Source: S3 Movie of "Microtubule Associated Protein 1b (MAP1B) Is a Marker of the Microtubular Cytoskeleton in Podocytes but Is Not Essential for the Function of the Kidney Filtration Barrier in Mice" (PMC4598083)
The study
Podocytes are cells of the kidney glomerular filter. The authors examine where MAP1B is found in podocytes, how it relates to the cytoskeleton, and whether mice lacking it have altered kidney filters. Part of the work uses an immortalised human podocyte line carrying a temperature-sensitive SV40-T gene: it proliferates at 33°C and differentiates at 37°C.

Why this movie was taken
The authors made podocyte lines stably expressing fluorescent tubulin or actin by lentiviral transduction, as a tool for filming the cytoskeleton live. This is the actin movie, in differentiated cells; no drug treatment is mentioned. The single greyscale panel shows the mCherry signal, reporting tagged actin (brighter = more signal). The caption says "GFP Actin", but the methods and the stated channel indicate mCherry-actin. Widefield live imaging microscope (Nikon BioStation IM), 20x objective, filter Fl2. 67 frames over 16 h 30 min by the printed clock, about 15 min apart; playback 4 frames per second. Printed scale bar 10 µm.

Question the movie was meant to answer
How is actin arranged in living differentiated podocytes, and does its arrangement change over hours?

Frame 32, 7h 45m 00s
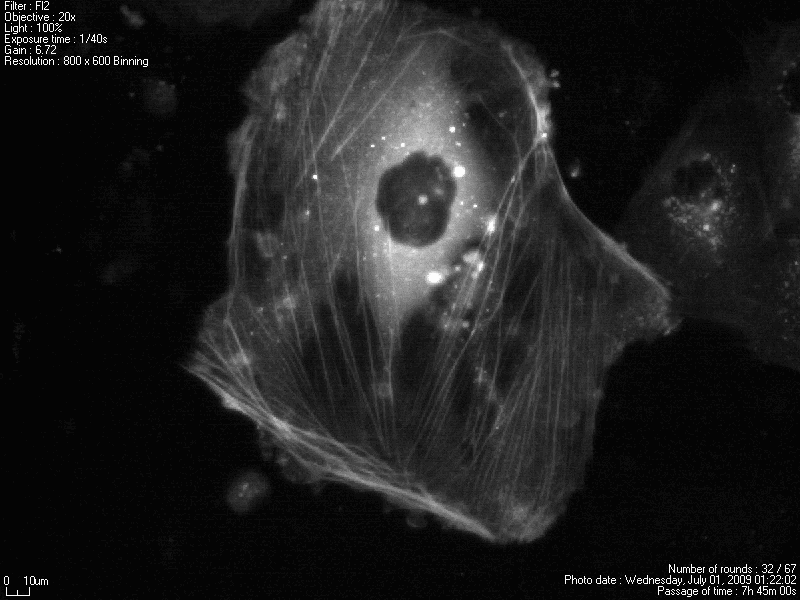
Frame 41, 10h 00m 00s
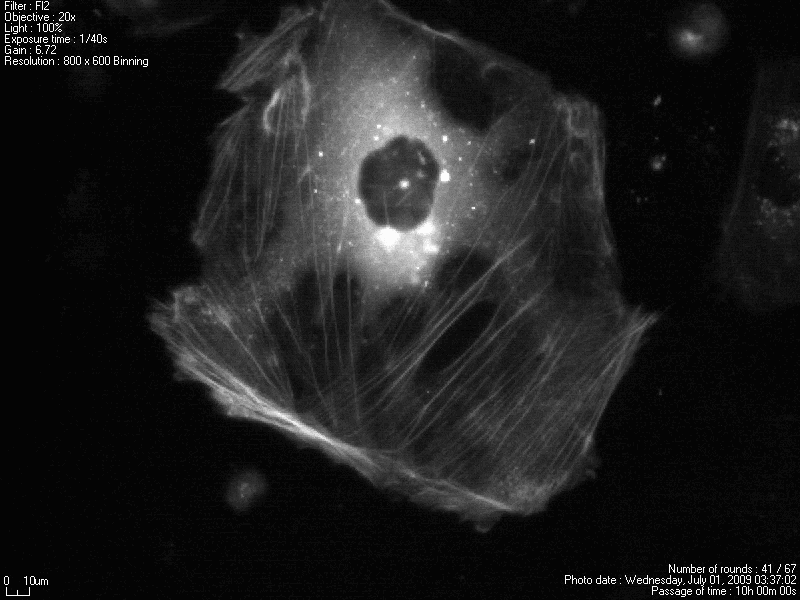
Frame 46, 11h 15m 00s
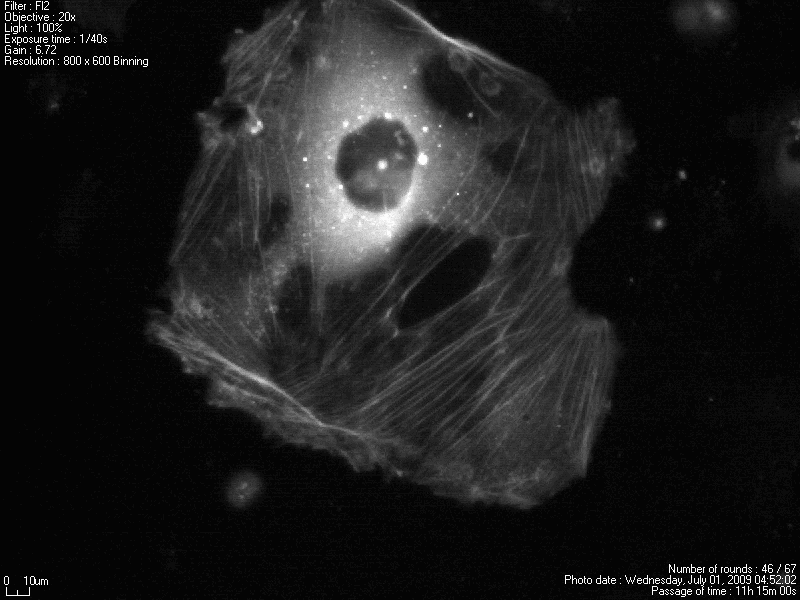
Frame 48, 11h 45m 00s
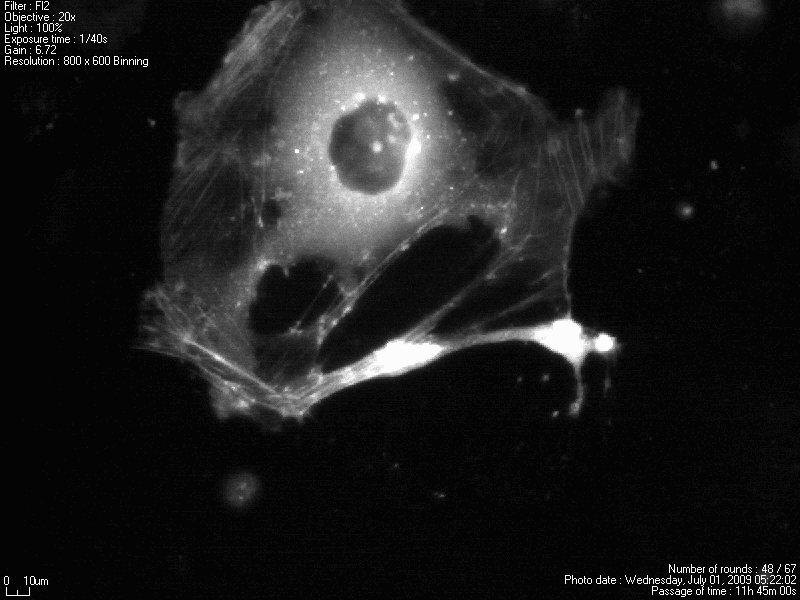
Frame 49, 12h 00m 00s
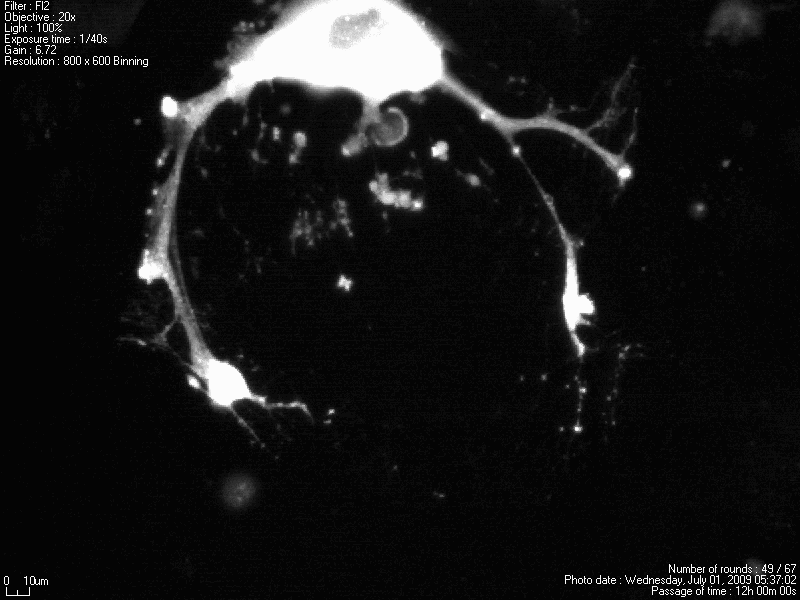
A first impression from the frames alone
Repeated opening and closing of holes before the lobe fails. Seen: a slit with bright ends opens by frame 40, shrinks by 41, and openings come and go until a large oval hole with bright nodes is present at frame 46. By frame 48 large openings flank the nucleus and the lower lobe has recoiled. Established: endothelial cells open transcellular tunnels and close them by actin-driven spreading. Inference: this podocyte may tear and reseal a very thin lamina, with failure when resealing no longer keeps pace. Reversible holes in podocytes could matter for a cell that thins under filtration load.

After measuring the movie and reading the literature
Kidney filter cell repeatedly opens and refills gaps
In one filmed kidney podocyte, sharp dark gaps about 20-60 micrometres long opened in its thin sheet and at least five filled in again, four of them within about 15-30 minutes, early in the film as well as in the two hours before the whole cell collapsed.

The test that would settle whether these are true holes, a membrane marker, is absent, and the best substitute went partly against it. What is firmly seen is narrower: in one podocyte, the only actin-labelled cell followed, sharp dark gaps repeatedly open in thin sheet between stress fibres and refill.

A slit 60 by 12 um with bright ends appears at frame 40, halves by 41 and is gone at 42. A similar gap is back at that site at 43 and nearly gone at 44. Another opens nearer the nucleus at 46, three main gaps are present at 47, and very large ones flank the nucleus at 48. Five gaps refill to sheet level, four of them within 15-30 min; one site clearly reopens. Two others, at frames 1-5 and 46, are not counted as complete closures.

Are they open through the cell? Their centres sit at 11-12 grey, against 20 or more for the dimmest lower-lobe sheet. That, with smooth outlines and bright nodes, favours full openings. But ground just vacated by the recoiling lobe reads 7-8 at similar distances, and old hole sites read 5.5-7.6 after collapse. The gap floor also does not follow surrounding brightness, so glow alone is not shown to explain the difference. The file has grey steps of 8 and clipped black, so the excess is within its limits. I put full openings at 60% and a film nearly free of actin at 30%. Microtubules crossing dark windows in both tubulin movies show that dark need not mean open.

Closing includes real refilling of the strip, with flanking bundles lying somewhat closer. Whether actin polymerisation drives it is untested.

The first reader's sequence is right, but its window too narrow: large gaps beside the nucleus at frames 1-10 and a round one at 13 preceded about 10 h of survival. From frame 14 to 38 no comparable gap was found. One death in one cell cannot show that failed resealing caused it. The right edge was already notched, and the whole cell contracted by frame 49, so late gaps may follow from contraction, lost adhesion or light damage; none was measured.

The source text mentions only spared cytosolic areas, and Fig 3 and S3 Fig show them in fixed cells. The nearest paper opened describes toxin-induced endothelial tunnels that reseal by lamellipodia. What may be new is a podocyte example without a stated drug, seen once; two relevant papers were unavailable.

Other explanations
1) Actin-poor but membrane-covered sheet, i.e. displacement of actin rather than a tear (about 30%, raised after the bare-ground test). For: floor 3-5 units above bare ground and independent of surround; paper's 'spared cytosolic areas'; microtubules cross windows in S1/S2. Against: this cell also has ordinary dim windows at 20-30, and the gaps form inside them as a distinct darker class. 2) Large vacuole or macropinosome (about 7%). For: smooth ovals. Against: 50-60 um spindles aligned with fibres, bright ends. 3) Focus, bleaching or compression (under 3%). Against: fibres remain sharp, changes are local, debris spot constant. 4) For the failure claim only: holes follow from rising contraction, loss of adhesion or light damage (about 60% for f46-48, inferred). For: several holes at f47, growing notch at the right edge f43-47, whole-cell contraction by f49, later fragmentation. Against: it does not explain f1-13; light dose and tension were not measured.

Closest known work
NEAREST: PMC5490010 (opened, passages). Endothelial cells given a RhoA-inhibiting toxin open transient tunnels to about 10 um radius, ringed by actomyosin, resealed by Arp2/3-driven lamellipodia. Same: transient gap in thin sheet, bright actin at parts of the rim, refilling. Different: cell type; toxin-relaxed cells, versus a podocyte with stress fibres and no stated drug; gaps here up to 60 um long. Left as new: reversible gaps in one podocyte, including one same-site reopening; mechanism not new and not tested.
PMC8185649 (opened, passages): WAVE complex at closing transcellular holes in HUVEC; closure mechanism shown there, not here.
PMC10959525 (opened, passages): caveolin-1 and toxin-induced endothelial tunnels, up to 10-20 um.
PMC4264519 (opened, passages): fixed rat podocytes with attenuated bodies, pseudocysts and detachment; no live gaps in passages read.
PMC11992033 (opened, passages): Lifeact podocyte reporter; no reversible gaps in passages read.
Not available: PMC3639391 and PMC5620362, likely relevant to closure and to mechanical opening.

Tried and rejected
- Background + 4 detector missed visible holes because their floor is raised; null discarded.
- Mean below a fixed threshold is partly set by that threshold (a neighbour's nucleus gave about 11), so core profiles and fixed masks replaced it.
- Halo model and bare-ground control did not bring the holes down to bare-ground level: evidence against, kept.
- Floor versus surround correlation: none, so haze alone is not demonstrated.
- Tubulin-window thresholding gave no usable comparison.
- Closure of the f1-5 gap by f6 and of the f46 hole: not counted as complete.
- Detector hits at f16-17 upper left and f21-26 right lie at cell margins; not counted.
- Holes as the cause of collapse: not supported.

